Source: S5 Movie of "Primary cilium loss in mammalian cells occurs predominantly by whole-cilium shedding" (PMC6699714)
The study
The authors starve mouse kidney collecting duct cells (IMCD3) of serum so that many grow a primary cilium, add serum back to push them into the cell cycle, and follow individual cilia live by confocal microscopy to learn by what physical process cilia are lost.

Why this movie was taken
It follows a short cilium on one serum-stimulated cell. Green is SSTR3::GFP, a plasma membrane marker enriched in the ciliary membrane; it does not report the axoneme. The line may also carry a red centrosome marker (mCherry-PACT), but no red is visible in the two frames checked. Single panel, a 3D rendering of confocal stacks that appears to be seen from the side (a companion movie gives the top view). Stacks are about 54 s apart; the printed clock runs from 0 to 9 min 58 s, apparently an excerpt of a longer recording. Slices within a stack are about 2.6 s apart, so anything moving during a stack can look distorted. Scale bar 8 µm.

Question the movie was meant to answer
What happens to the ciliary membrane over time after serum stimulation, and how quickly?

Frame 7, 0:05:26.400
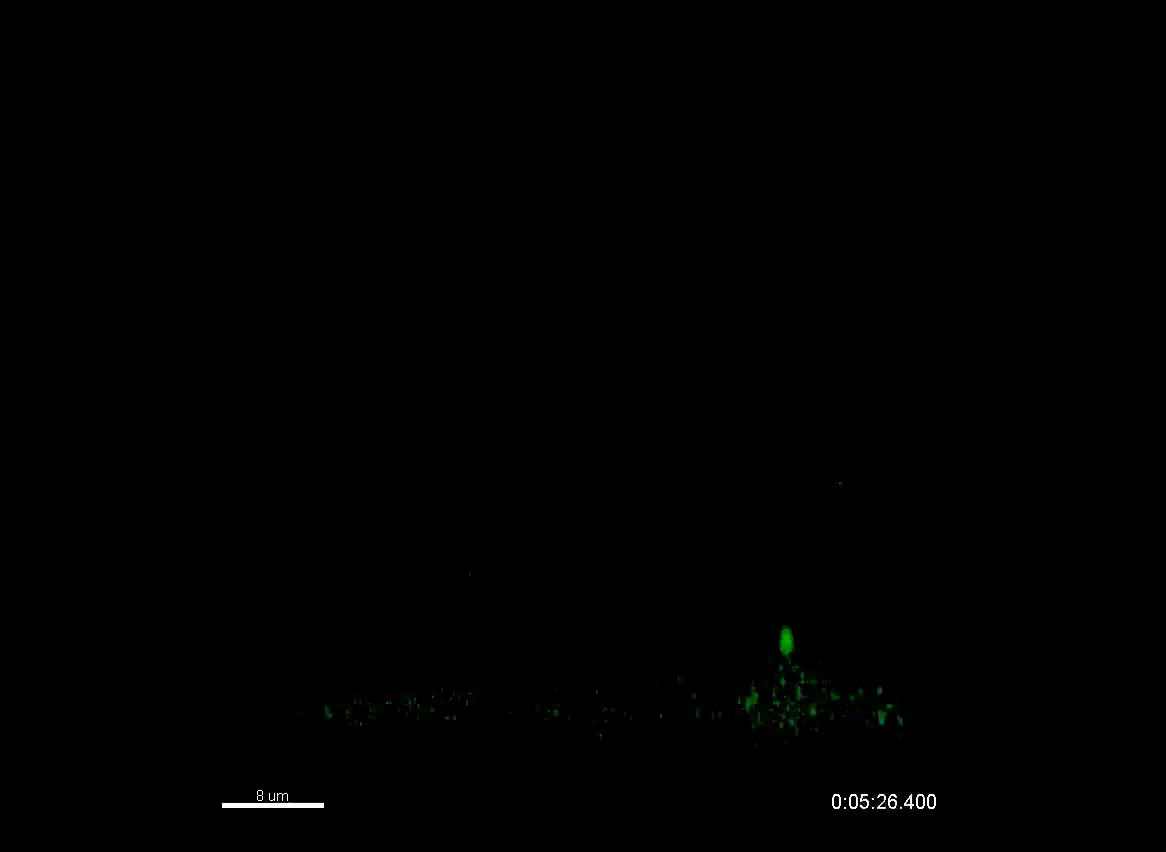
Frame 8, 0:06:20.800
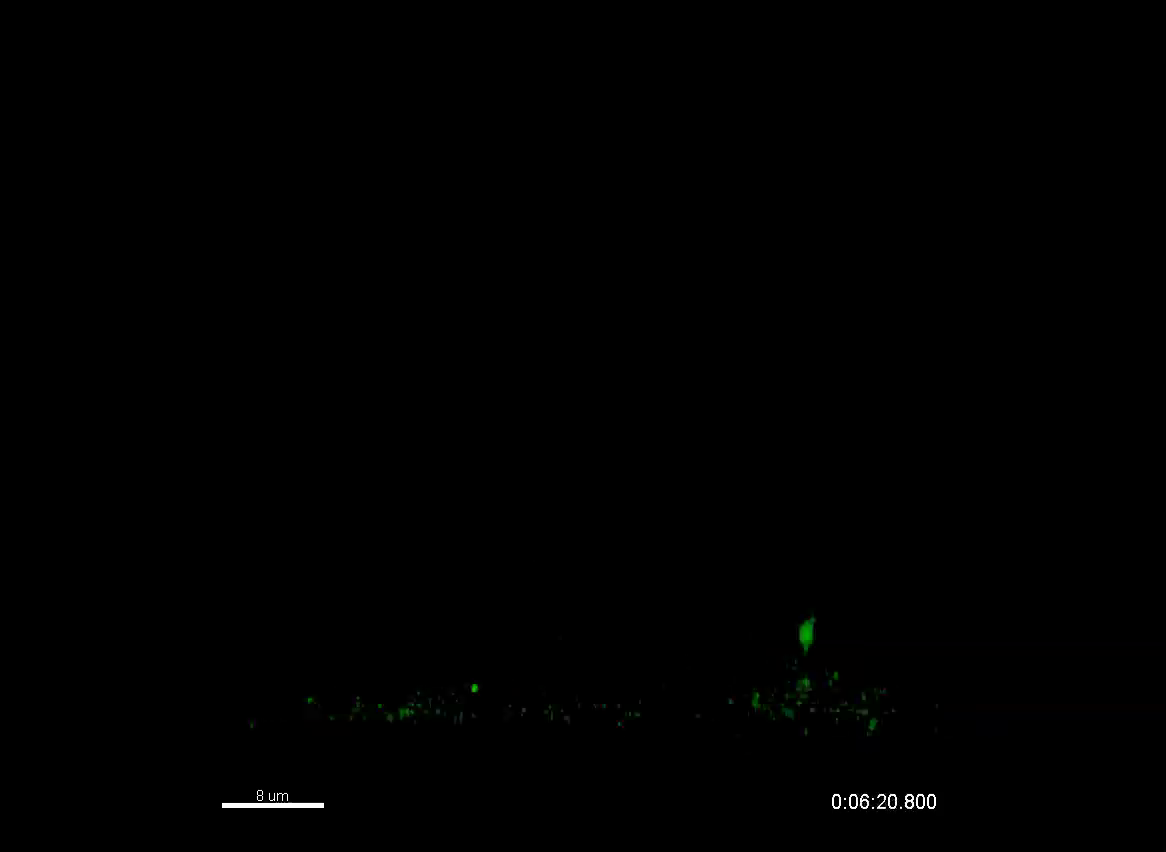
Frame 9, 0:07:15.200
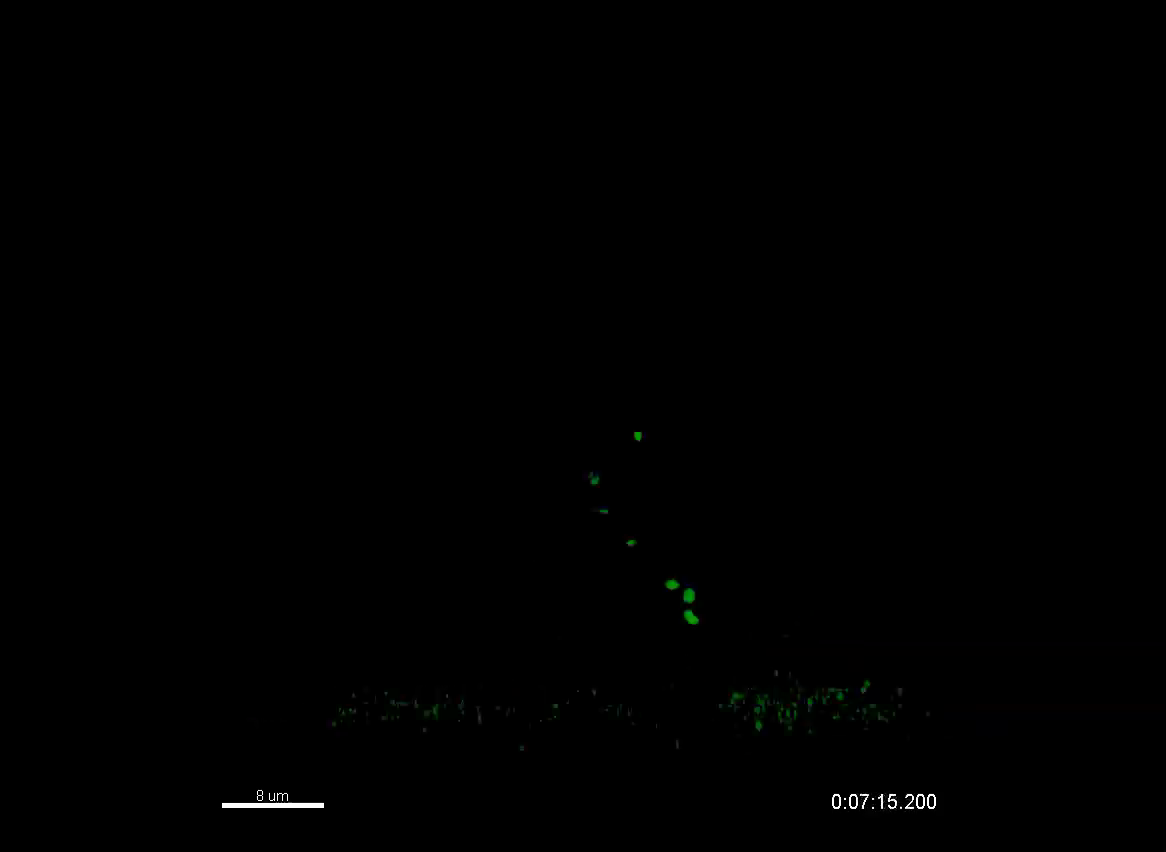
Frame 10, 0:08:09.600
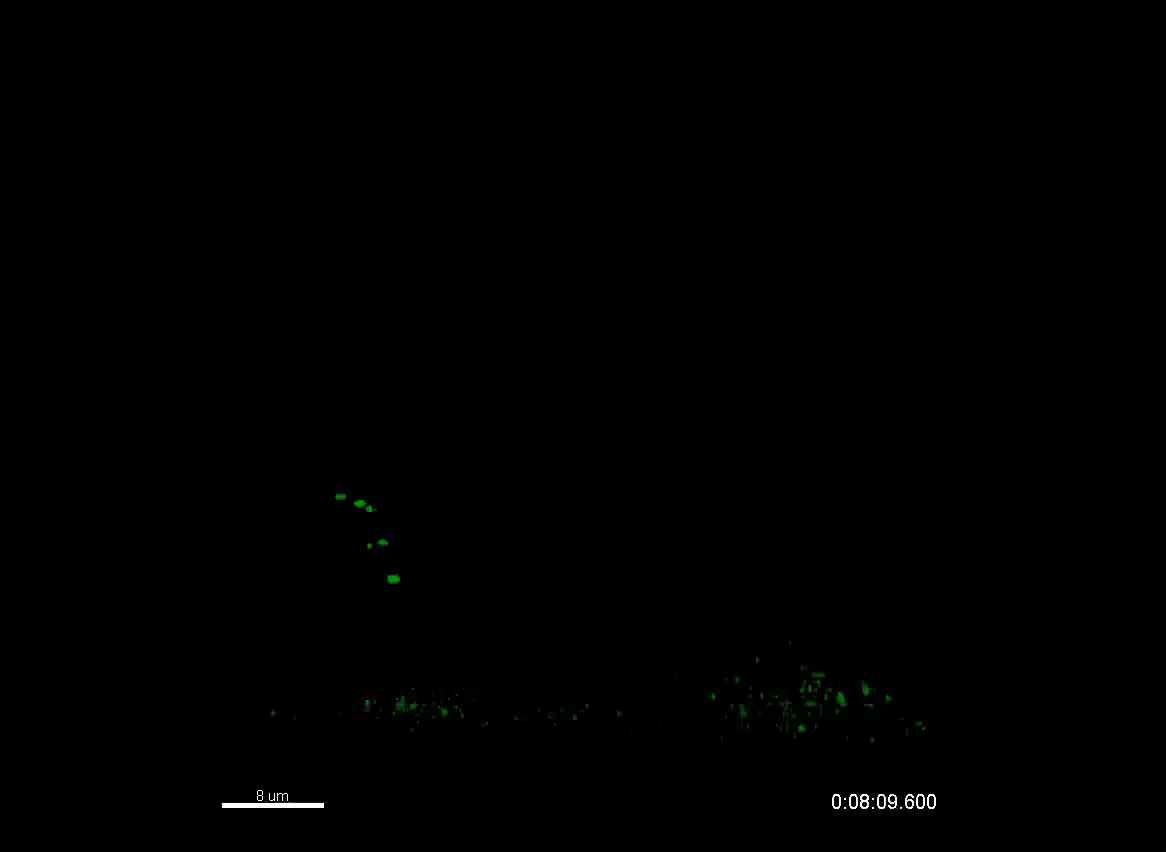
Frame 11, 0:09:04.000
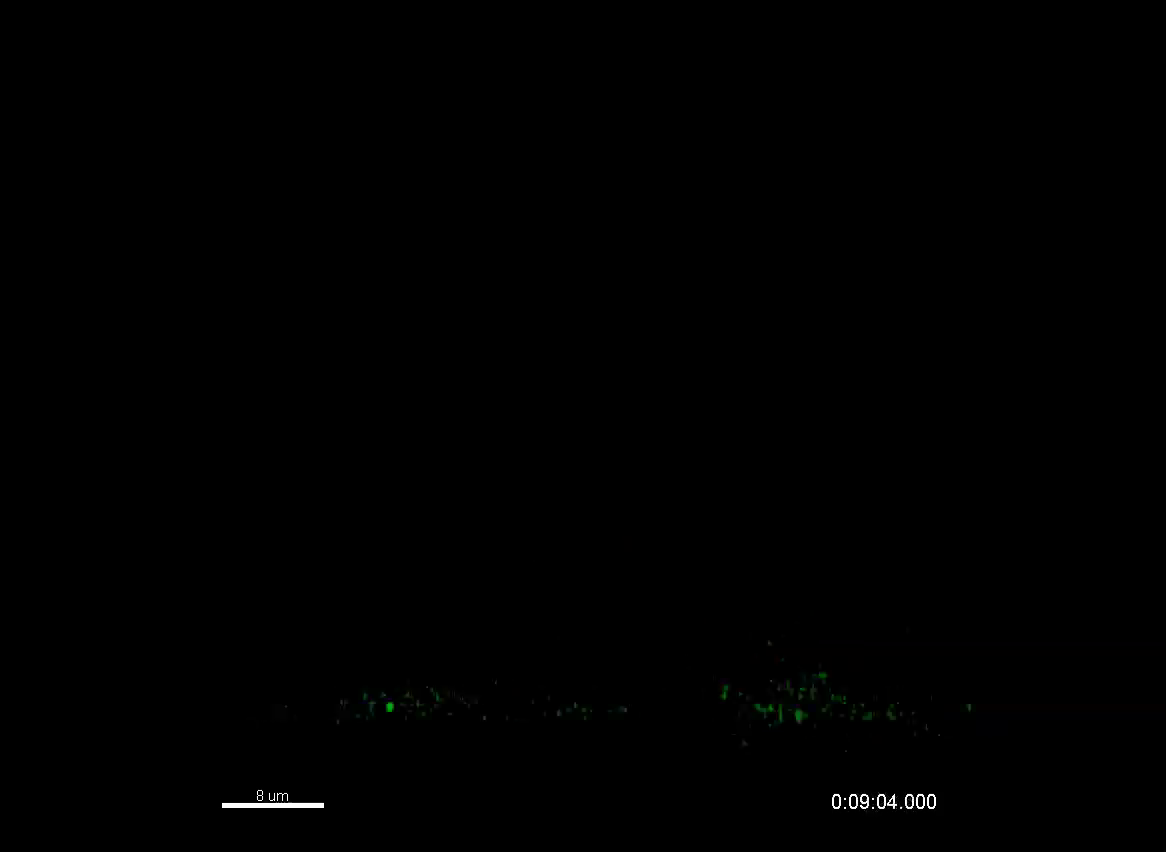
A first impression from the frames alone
The shed membrane may really be several pieces: some bodies lie at nearly the same height. Seen: at 8:09 two middle bodies lie about 1 µm apart at almost the same height, and the three upper ones fall within roughly 1 µm of height. At 7:15 two lower bodies are also less than about 1 µm apart in height. From the stated timing there are at most about 21 slices per stack, and the labelled structures span at least about 27 µm, so slices are probably over 1 µm apart. Inference: some bodies may share one slice, where a single drifting cilium should not appear twice. The single-cilium account also needs it to rise with the scan during one stack, sink again, then rise with the next scan. Several pieces need no such coincidence. A combined signal above the original does not exclude pieces if the cilium's display was clipped. Against this, a slight tilt of the view could fake equal heights, and a small particle can also diffuse several micrometres vertically during a stack.

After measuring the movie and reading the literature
Shed cilium: one piece or several? Still undecided
In one filmed event, a cilium released from a kidney cell appears as a string of six spots in two successive 3D scans; the spots are real, but their similar heights do not show several pieces, because slices are only about 0.5 µm apart, and neither one drifting cilium nor freely drifting pieces fits well.

The deciding test, raw slices listed one by one, cannot be run on this rendered movie, and none of the models I could simulate fits well.

After serum stimulation one short cilium stands on its cell for eight stacks. In the next two stacks it is gone and a string of green bodies lies above and beside the cell. This is one event; S6 is its top view, and 0 of 2 other loss movies shows a string.

The spots and heights are as the first reader described: at 8:09 a middle pair differ by 0.28 µm and the upper three span 0.99 µm; at 7:15 a lower pair differ by 0.88 µm. The topmost 7:15 spot is probably an unrelated particle (inference).

The inference from equal heights does not hold. It needs slices over 1 µm apart, but cell-layer rows band at about 0.57 µm, with a measurement that recovers known spacings in simulated data, and Methods give 0.5 µm. Not every column strip or frame shows the banding. Only one pair could share a slice, and two ends of one cilium could do that too.

The inference from scan timing is stronger. About 42 slices fit in 54 s, at most 1.3 s each, not the 2.6 s stated. One object must rise with the scan, sink, and rise again. Simulated single pieces did so in 0-0.2% of runs; three to six pieces in about 1-46%.

Yet the group moved 25.6 µm in one interval with scatter across the drift of 2.5 then 1.9 µm. With that compactness required, independent pieces reach at most 0.8% and a single piece at most 0.08%. The comparison usually favours pieces severalfold, but I set the criteria after seeing the data, and rotation and real flow are left out. Linked beads were not simulated. I also looked for motion breaking up an attached cilium in S3; it smears and zigzags but stays nearly continuous, which gives the motion account little support.

The paper already reports the fragmented look and explains it as motion, citing comigration; Fig 3B shows partial shedding with tubulin in fragments. In glioma cells, released ciliary lengths break into smaller pieces (PMC6219037). I put one drifting piece at about 45%, separate pieces 30%, linked beads 20% and debris 5%; I score the novel case at 0.4 because several of these numbers rest on an incomplete model. What remains is a modest doubt about one example, not about the paper's conclusion that cilia are shed, which rests on other experiments.

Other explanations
A. Separate pieces drifting together (about 30%). FOR: three to six pieces gave the vertical pattern in about 1-46% of runs. AGAINST: adding compactness leaves at most 0.8% (slow diffusion) and 0.02-0.5% for three or six faster pieces, v at most 0.08% for one. Usually several-fold better than one piece, but poor, and criteria were set after seeing the data. Most spots are as wide in the top view as the end-on cilium or somewhat narrower (66-140 px v 91-177 px; one is 28 px), which does not discriminate.
B. Beads on a thin thread (about 20%). FOR: explains order, compactness and height spread without scan coincidence. AGAINST: no thread is visible, and a 2.1-2.8 µm tall cilium must stretch beyond 10 µm. Not simulated.
C. Tilt faking equal heights: shifts of about 1-2 px, relevant only to the 542/545 pair; a full camera solution was not possible.
D. Two ends of one cilium lying in one slice: 1.7 µm fits, so even a shared slice would not prove two pieces.
E. Unrelated debris (about 5%): free particles are isolated compact spots, whereas the string appears as the cilium disappears.

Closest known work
Nearest: PMC6699714 (source, opened): same event, fragmented look described and explained as motion.
PMC6219037 (opened): glioma cilia release 1-5 µm lengths that broke down into smaller pieces. Same: released ciliary membrane breaking up. Differs: tumour cells, Arl13b:GFP, tip excision.
PMC7368097 (opened): cites shedding; passages read do not address fragments.
Abstract openings only: PMC8789910 (ciliary fission), PMC7093003 (shedding at the transition zone), PMC4490561 (beads on a string in apoptotic cells).
What is left as new is small: a check of the authors' motion explanation on this one event. No new biology is shown.

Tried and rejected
Equal heights as proof of a shared slice: rejected for gaps near 1 µm, unresolved for 1 pair.
Summed brightness as a piece count: sums are 36-49k for the cilium, about 55k and 35k for the bodies, from a thresholded projection, so not quantitative.
S3 attached cilium as a control for motion break-up: I counted components, but the enlarged view did not support it.
Alternating scan direction: would need the drift to reverse in the second string; rejected by reasoning, not simulated.
First simulation (few runs) replaced by 20,000-run versions. They omit cilium rotation, display threshold and real flow.
Exact tilt from two views: not solvable with my affine fit.

